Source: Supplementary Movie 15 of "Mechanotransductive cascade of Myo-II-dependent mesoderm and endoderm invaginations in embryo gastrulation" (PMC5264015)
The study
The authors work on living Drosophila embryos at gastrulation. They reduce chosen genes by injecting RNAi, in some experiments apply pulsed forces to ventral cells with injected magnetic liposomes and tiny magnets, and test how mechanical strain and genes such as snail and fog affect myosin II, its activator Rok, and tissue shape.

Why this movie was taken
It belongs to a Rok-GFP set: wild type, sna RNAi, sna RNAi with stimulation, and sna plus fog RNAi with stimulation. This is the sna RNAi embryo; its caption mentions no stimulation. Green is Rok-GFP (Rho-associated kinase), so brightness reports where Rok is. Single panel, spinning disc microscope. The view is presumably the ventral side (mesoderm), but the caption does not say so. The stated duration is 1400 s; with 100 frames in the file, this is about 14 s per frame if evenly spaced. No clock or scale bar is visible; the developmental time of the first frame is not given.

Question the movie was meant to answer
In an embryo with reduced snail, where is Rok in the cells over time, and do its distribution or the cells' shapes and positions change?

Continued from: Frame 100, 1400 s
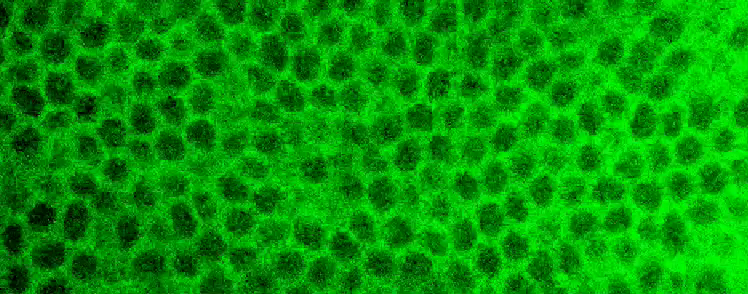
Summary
Wild-type ventral cells fold inward when Twist, Snail and Fog signalling activate Rho1, which recruits Rok to the medial apical cortex. Rok activates myosin II, and the apices shrink. In this sna RNAi embryo, the sheet never visibly constricted or converged over 1400 s. Rok-GFP stayed diffuse around rounded dark profiles, probably nuclei that exclude it. At 0 s nuclei filled most of the section; by 651–665 s fewer than half still stood out strongly, and most of mid-field was even cytoplasm. They reappeared broadly but incompletely at 679 s, with further gains at 707 and 820 s, faded slowly again and partly returned at 1358–1372 s. Jumps in focal depth best explain the abrupt returns, and drift of the plane through nuclei at staggered heights explains much of the slow loss. Nuclei on both sides of mid-field drifted the same way, nearly three cell spacings in all, but those toward one flank moved faster. The sheet therefore widened across its short axis by about 12%, mostly after 400 s, and no midline gathered it. Many frames repeat the one before, and larger steps at 57, 721 and 1061 s are probably pauses in recording, so times are approximate.

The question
The movie answers this partly. In the visible section, Rok-GFP remains cytoplasmic between presumed nuclei, with no lasting medial spots or distinct junctional enrichment at 0, 453, 792, 1131 or 1400 s. The most telling period is 552–665 s. In the study's wild-type Rok-GFP recording, nuclei also leave the section, and compact Rok clusters follow in that region by about 8 minutes; in the stimulated sna RNAi recording, clusters also appear by 7–8 minutes. Here the emptied band stays smooth. That favours a failure to recruit Rok, but the section may lie below the apical cortex and the embryos may differ in stage, so it is not proof. Positions change by drift and slow widening, whereas the wild-type sheet closes by more than 10% within its first 5 minutes. Nuclear profiles change size and contrast, but cell outlines are not visible, so apical shape cannot be measured. The absence of a furrow is consistent with reduced Snail if this is ventral tissue at the right stage. Knockdown strength is unknown, and one embryo cannot establish cause.

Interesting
First, the sheet widens instead of narrowing, and moves faster toward one flank (453–1400 s). Changes of depth at 679 and 820 s do not undo the widening, so I think it is real. Two companion sna RNAi recordings with a membrane marker show little or no such widening, so it may be particular to this embryo. A pull from tissue outside the view is possible, with low confidence: in wild type, ectoderm cells stretch around the time the mesoderm folds, but little in twist mutants (PMC11081494). A wider view with a membrane marker and a Twist reporter would show where the mesoderm lies and whether anything folds beside it.

Second, neighbouring nuclei appear to lie at different heights (453 and 1131 s), perhaps because crowded columnar cells stagger them, and the nucleus-poor mid-field patch recurs. I am fairly confident of the staggering, but not of active nuclear movement or of a distinct group of cells. Z-stacks with histone-RFP and a membrane marker would separate nuclear movement from focal drift and curvature.

Third, some nuclei fade without their neighbours. Nuclear-envelope breakdown at mitosis would also let Rok-GFP enter, and Twist targets such as tribbles and frühstart normally hold back division in the mesoderm (PMC7054018), so a disturbed mesodermal programme might alter its timing. I think this unlikely: some profiles return, and no paired daughter nuclei were identified. Histone and nuclear-envelope markers, or phospho-histone H3 staining, could exclude it.

